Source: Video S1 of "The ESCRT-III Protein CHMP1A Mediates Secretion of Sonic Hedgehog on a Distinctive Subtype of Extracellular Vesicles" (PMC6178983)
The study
The authors examine what the ESCRT-III protein CHMP1A, mutated in a human microcephaly with a small cerebellum and pons, does in brain development, and how it relates to the secreted signal sonic hedgehog (SHH) and to extracellular vesicles. They use mutant mice, human cerebral organoids and cultured cells.

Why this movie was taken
To follow both proteins inside live cells. SVG-A cells (a human fetal glial line) were co-transfected with mNeonGreen-SHH and TagRFP-CHMP1A, so both proteins are ectopically expressed, and imaged 48 h later at 37°C. From the tags, green should be SHH and red CHMP1A; the frames carry no colour labels. Spinning-disc confocal z stacks (0.5 µm steps, 100x objective) were taken every 5 s and are shown as one 3D volume in a wireframe box. The printed clock runs from 0:00 to 2:25 (min:s), 30 frames. No scale value is given.

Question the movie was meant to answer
How are SHH and CHMP1A distributed relative to each other inside a living cell, and does this change over time?

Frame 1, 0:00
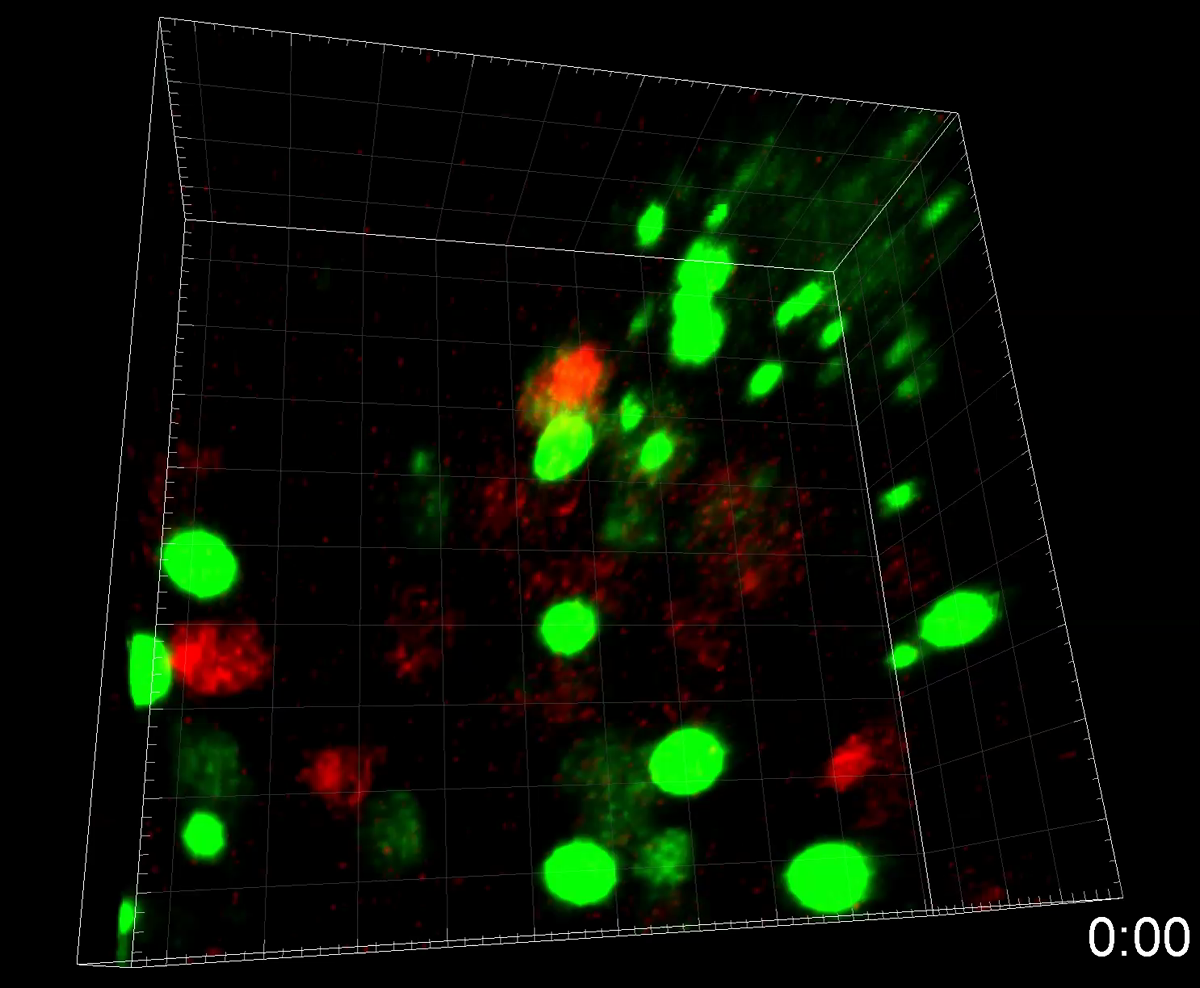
Transfected human glial cells are making two tagged proteins that meet, if at all, at membranes. SHH is a lipid-modified signal that travels through the secretory pathway and, in other work, can leave cells on extracellular vesicles. CHMP1A is an ESCRT-III subunit: it cycles between cytosol and membrane, where ESCRT-III polymers and the ATPase VPS4 pinch off vesicles budding into endosomes. The resulting multivesicular bodies either fuse with lysosomes or release their vesicles outside the cell. The experiment asks whether CHMP1A sits on SHH-carrying compartments, and whether that association is stable.

At the start, the two proteins are mostly separate. SHH is concentrated in smooth, rounded bodies of varied size, with dimmer, rounded, granular SHH clouds between them. The bodies are probably enlarged endosomes or secretory compartments, though overexpression aggregates are possible, and no organelle marker decides it. CHMP1A forms grainy patches and scattered puncta, consistent with many small membrane-bound assemblies. The clearest meeting is one dense CHMP1A cluster that lies within a dim, granular SHH cloud, with a bright SHH body abutting both. Dim granular SHH holding grainy CHMP1A would fit a multivesicular body, but overlap along the viewing direction could mimic it, and saturated SHH could hide CHMP1A inside the bright bodies. Later frames can test whether the pair stays together.

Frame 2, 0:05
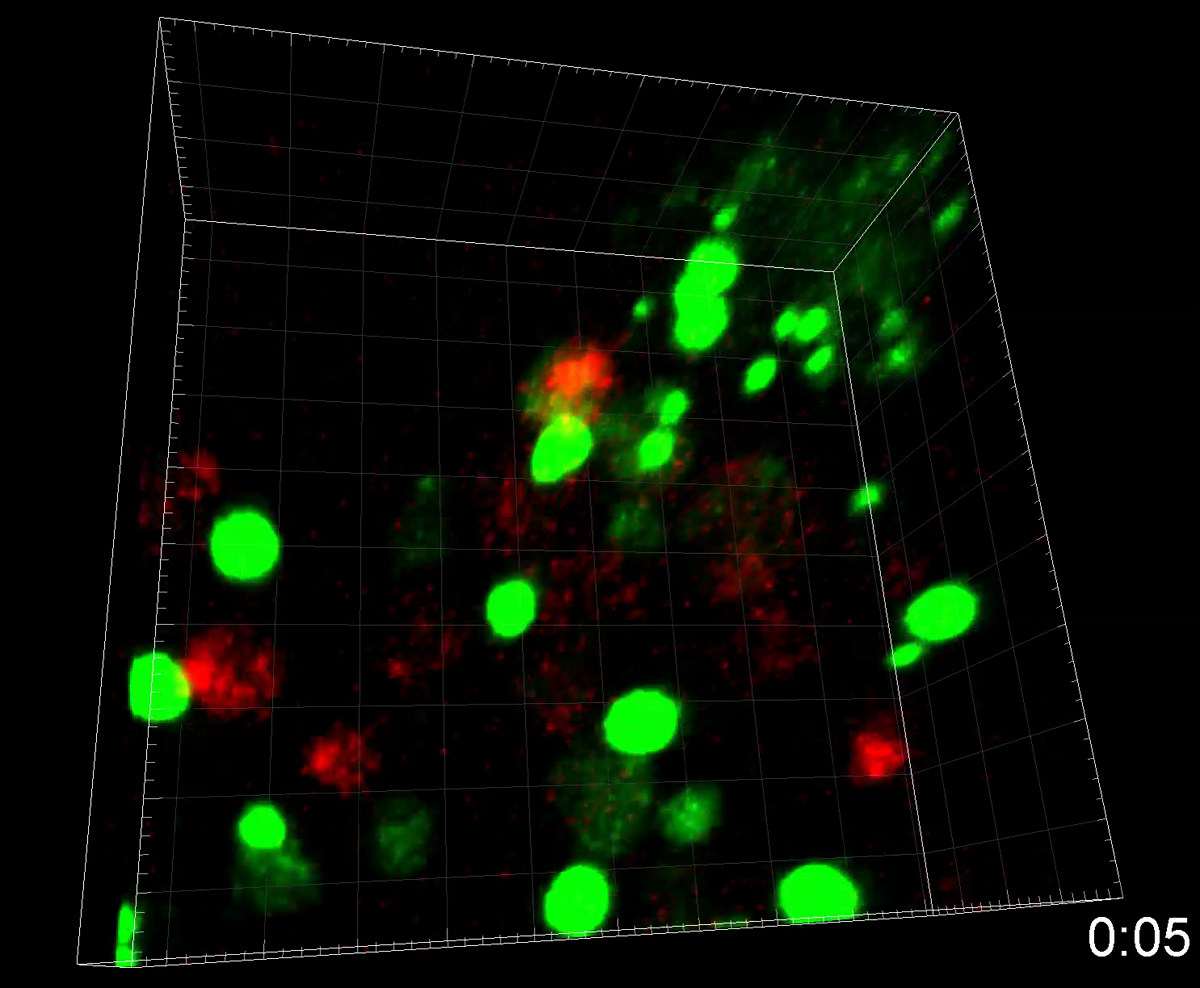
The SHH-filled bodies are mobile, and over these 5 s they move independently of one another. Judged by size and position, one large body shifts inward from the cell volume's edge, the central one goes the opposite way, and others move less, so stage drift cannot explain it. The largest steps are about one body diameter. Motor-driven transport or jostling in the cytoplasm could do this; one interval cannot separate them.

The dense CHMP1A patches move less but change outline and grain, as expected if their small assemblies rearrange, though noise contributes. The central SHH body has shifted away from part of the diffuse CHMP1A beside it, so that proximity was probably incidental. By contrast, the CHMP1A cluster in the dim SHH cloud keeps both the cloud and its bright neighbour, and at the edge a bright body and a CHMP1A patch shift the same way, with more overlap where they meet. This favours physical association for these two pairs, but one step is weak evidence and gives no sign of cargo transfer.

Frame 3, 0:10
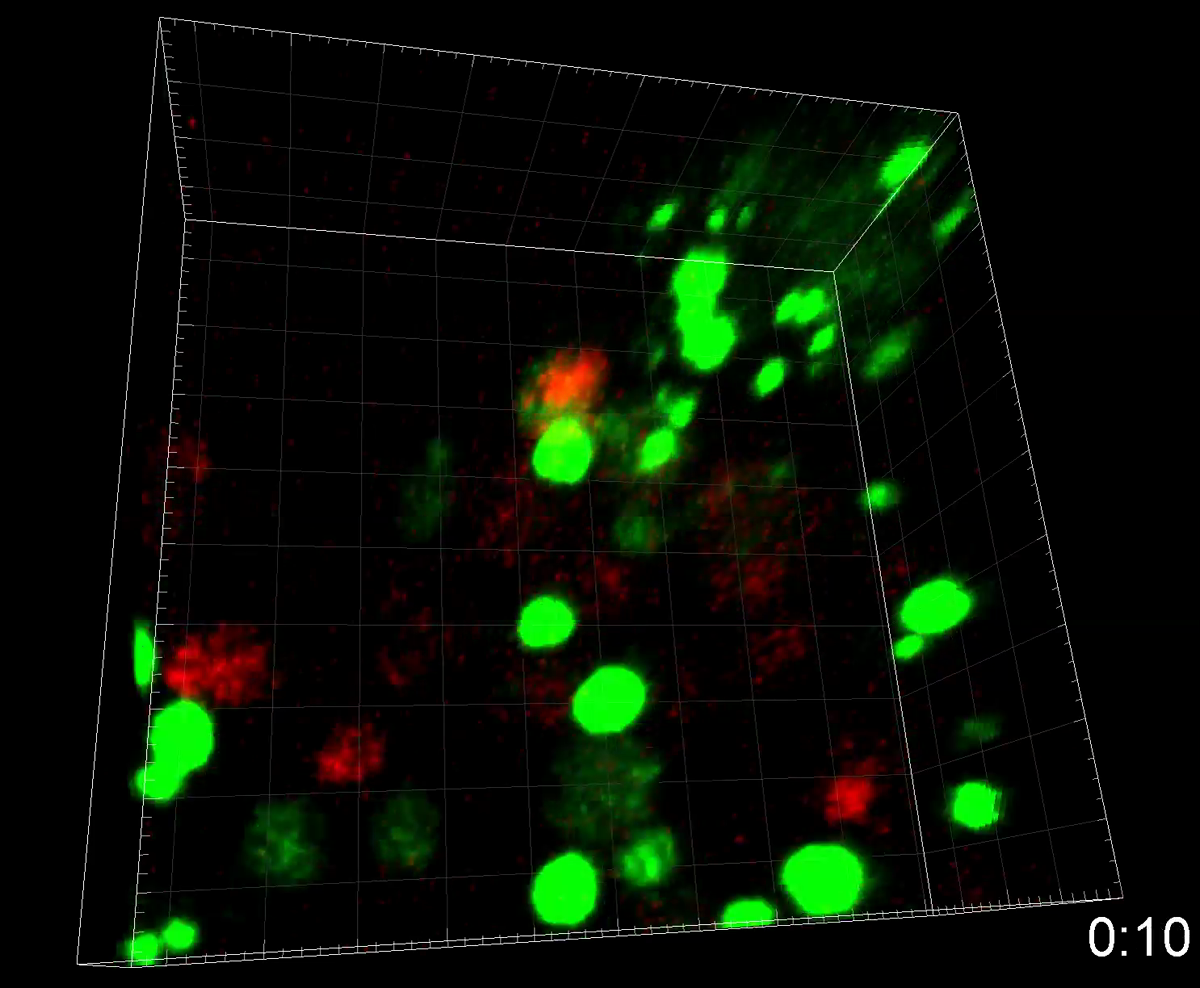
The SHH bodies travel fast enough to change neighbours within 5 s, while most CHMP1A patches and the faint SHH clouds stay near their places. Two bodies seen before are no longer where they were and others appear near the volume's edges. They probably moved far or crossed the boundary, so identities are uncertain and disappearance need not mean fusion or secretion. Where one body vanished, the granular SHH cloud beside it remains, suggesting a separate, less mobile SHH pool rather than a halo of that body.

The edge pair has lost most of its overlap: a body now lies beside the CHMP1A patch, whether the same one or a newcomer. This weakens my earlier case for physical association there; a brief contact or chance superposition fits better. The CHMP1A cluster in the dim SHH cloud still overlaps it, with the bright body at their border, and is now the best candidate for a stable SHH–CHMP1A association. Another CHMP1A cluster, on the opposite side, shifts by more than half its own width, so these assemblies are not fixed.

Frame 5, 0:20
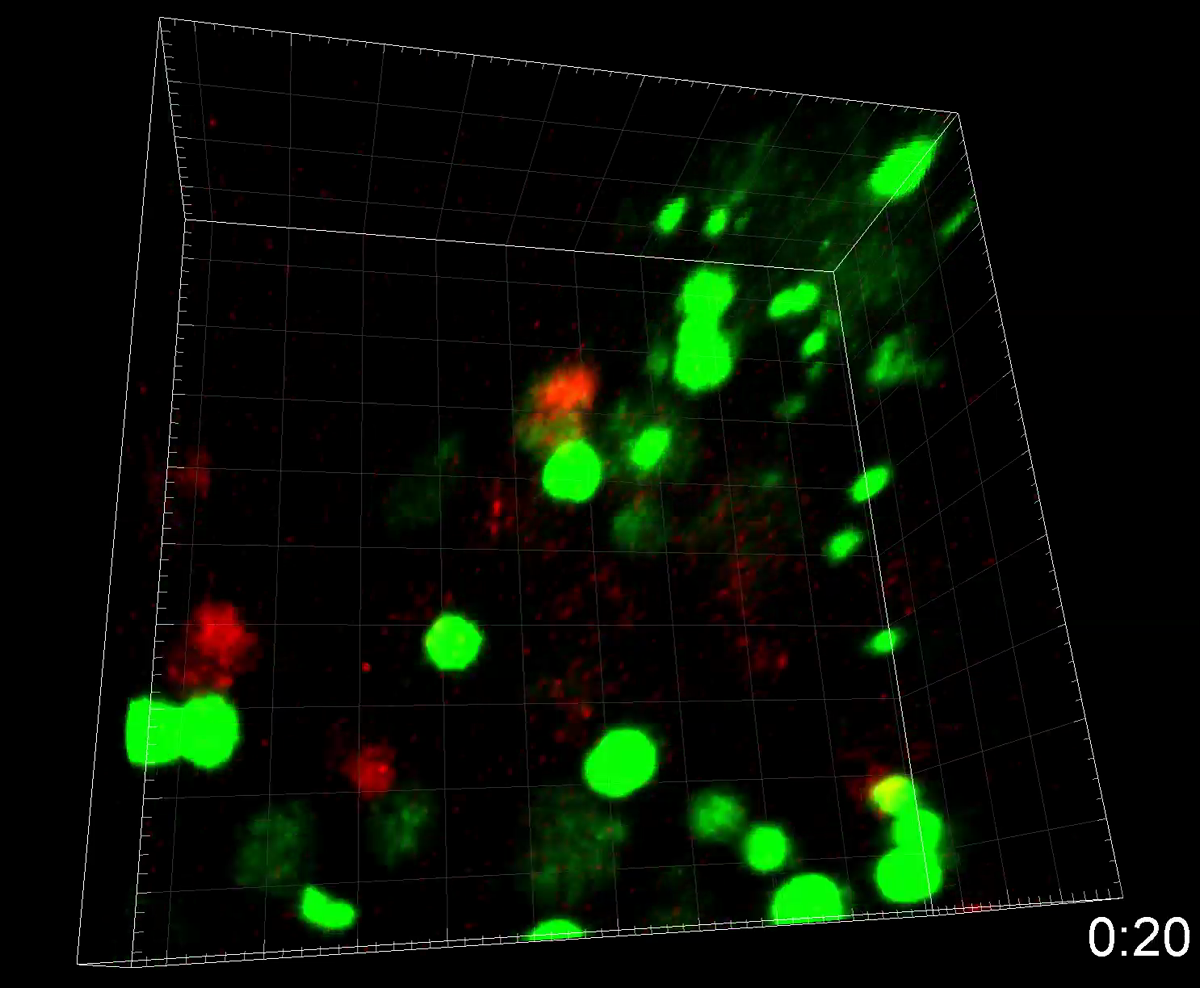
The SHH bodies keep moving and make another encounter with CHMP1A. Near the volume's edge, a dense CHMP1A cluster that was free of SHH 5 s earlier is now overlaid by an SHH body, giving mixed signal, with two more bodies strung beside it. Another large body nearby vanishes in that step, but whether it joined this group is unclear. On the opposite edge, SHH and CHMP1A overlapped at 0:15 and separated by 0:20, so one such overlap lasted only seconds: probably transient contact or superposition.

At the persistent pair, the bright SHH body only abuts CHMP1A, while CHMP1A keeps overlapping the dim, granular SHH cloud. That dim compartment, possibly endosomal, is the better candidate for sustained association.

Of two central bodies, one holds its heading in small steps and the other turns between larger ones, so two steps do not tell motor transport from jostling. Another body slides partly out of the volume, confirming that boundary crossing explains some losses.

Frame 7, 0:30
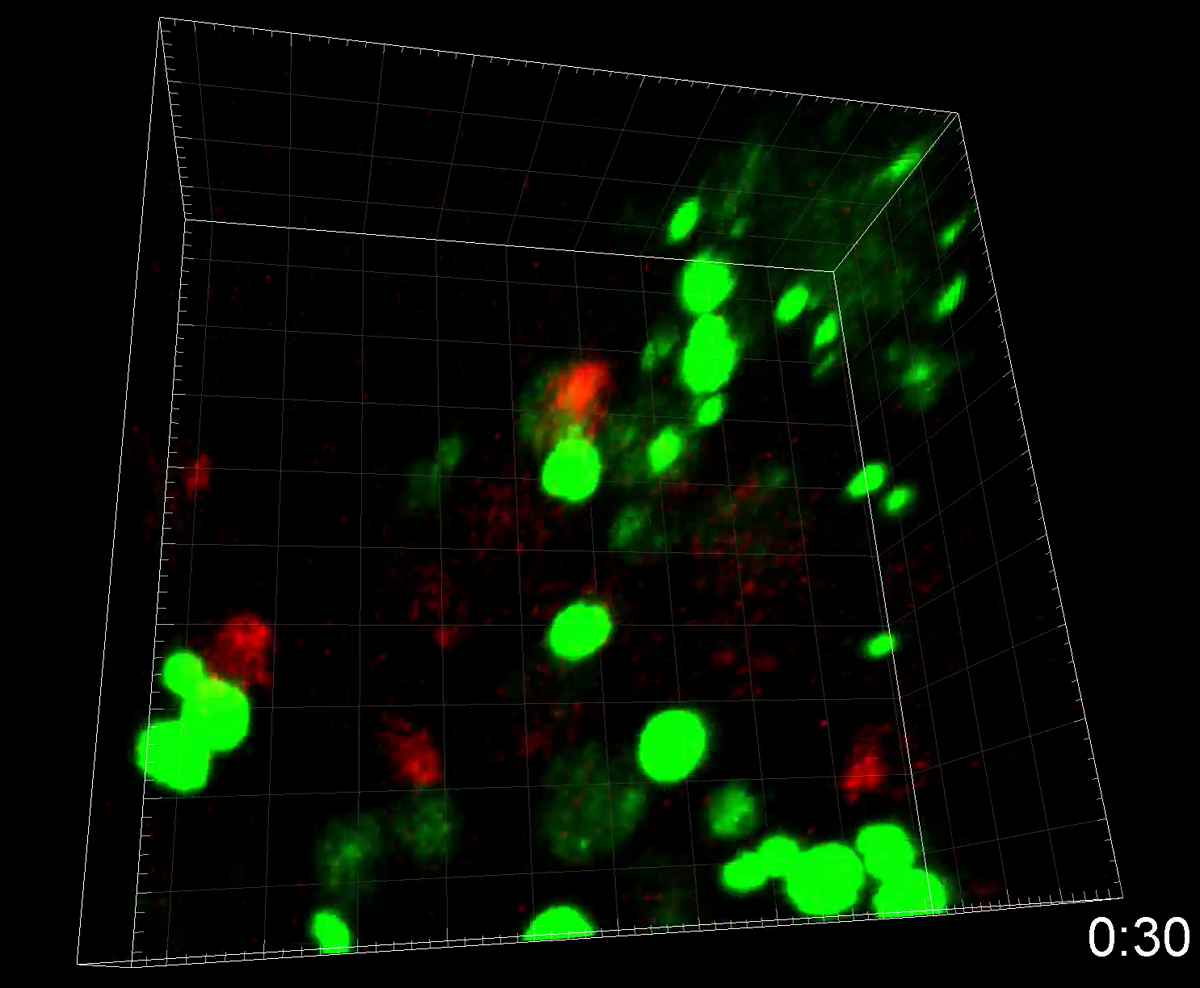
The SHH bodies keep making brief encounters with CHMP1A, and none yet looks like a stable union. The overlap near the edge is gone by 0:25: the CHMP1A cluster is clear of SHH again and stays clear at 0:30, while SHH bodies gather below it in a chain. Their rounded outlines remain visible, so this is crowding or docking, without evidence of fusion. On the opposite edge a third SHH body arrives and CHMP1A gains a slightly mixed border with one of the group, a new contact or superposition.

At the persistent pair, the bright body moves onto CHMP1A at 0:25 and is back off it at 0:30. CHMP1A now sits partly to one side of the dim SHH cloud, so they remain close but probably occupy separate or only partly shared compartments.

If tracked correctly, two central bodies jump in the first step, one by about two diameters, and then nearly stall. Both jumps carry them back toward places they held earlier, so they are wandering within a confined region. That fits jostling, loose tethering or short back-and-forth runs better than sustained transport.

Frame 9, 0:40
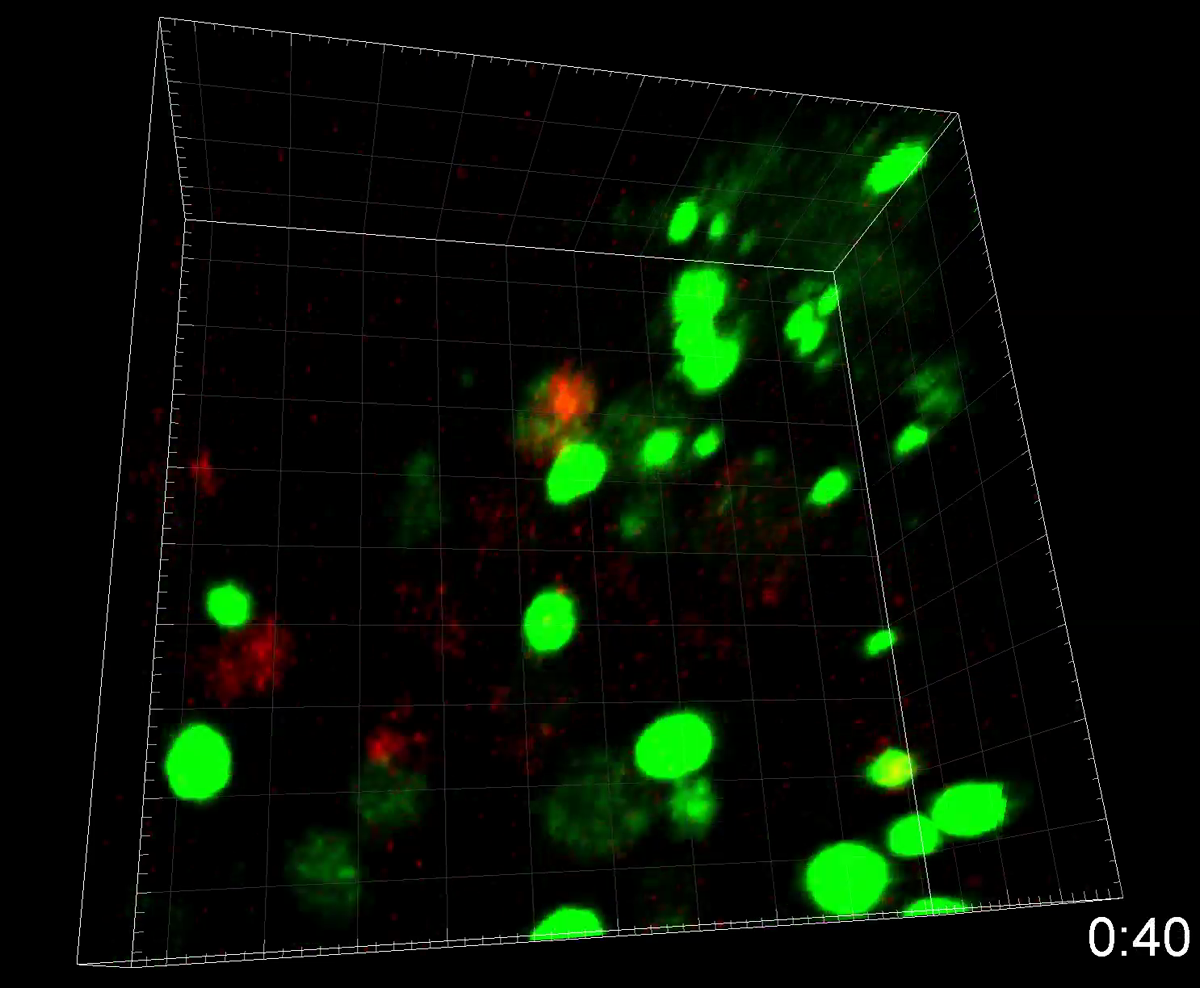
The SHH bodies keep separating and regrouping without visible fusion. The chain below the edge CHMP1A cluster has broken into distinct bodies by 0:35, which argues against stable docking or merging. By 0:40, a smaller SHH body overlies that same cluster, giving strongly mixed signal. This second encounter hints at a favoured meeting place, though crowding or superposition could produce it. On the opposite edge, the group also disperses: the smallest body still borders CHMP1A with mixed signal at 0:35 and is clear of it by 0:40, while another is cut by the volume's boundary before disappearing.

At the persistent pair, CHMP1A shifts back over the dim SHH cloud, restoring overlap through 0:40. Another CHMP1A patch remains next to a dim SHH cloud as both shift, although a neighbouring cloud makes identities uncertain. Some clouds therefore move more than I suggested earlier. These observations favour longer-lived proximity to dim SHH compartments than to most bright bodies, but do not show ESCRT activity or cargo transfer.

CHMP1A signal has fallen to about half its starting value in clusters and diffuse speckle alike, while SHH has barely changed. A loss shared by every pool is most likely photobleaching, not ESCRT-III coming off particular membranes.

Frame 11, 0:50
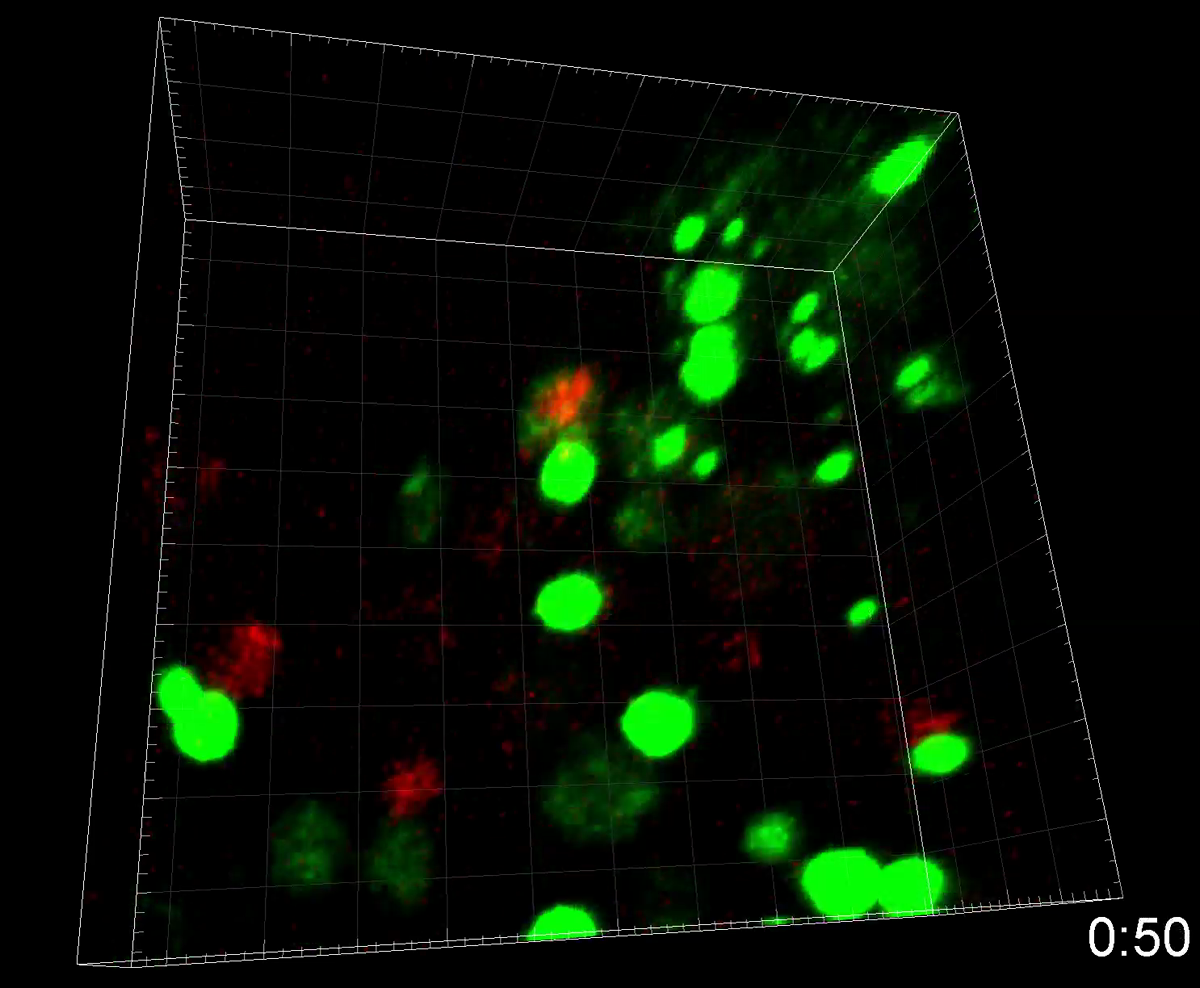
The CHMP1A clusters keep dim SHH clouds as neighbours while bright SHH bodies come and go around them. At the persistent pair, CHMP1A stays over its dim cloud throughout as the bright body remains at its border. Farther toward the opposite edge from the repeatedly visited cluster, another CHMP1A patch and its dim cloud shift the same way, though a gap opens between them, while a nearby cloud moves oppositely. That argues against drift and weakly supports a physical link, such as shared or tethered membranes.

At the repeatedly visited edge cluster, a small SHH body of the size seen over it at 0:40 abuts one side at 0:45 and another at 0:50. The body moves little in that last step; it is the CHMP1A cluster that shifts past it. If it is one body, contact has lasted about 10 s, which would fit loose tethering or two compartments confined together, though a newcomer is possible.

Not all dim compartments are slow: a compact one touching a central bright body at 0:45 lies well away by 0:50. A crowded column of bodies also separates, so contact there was not complete fusion.

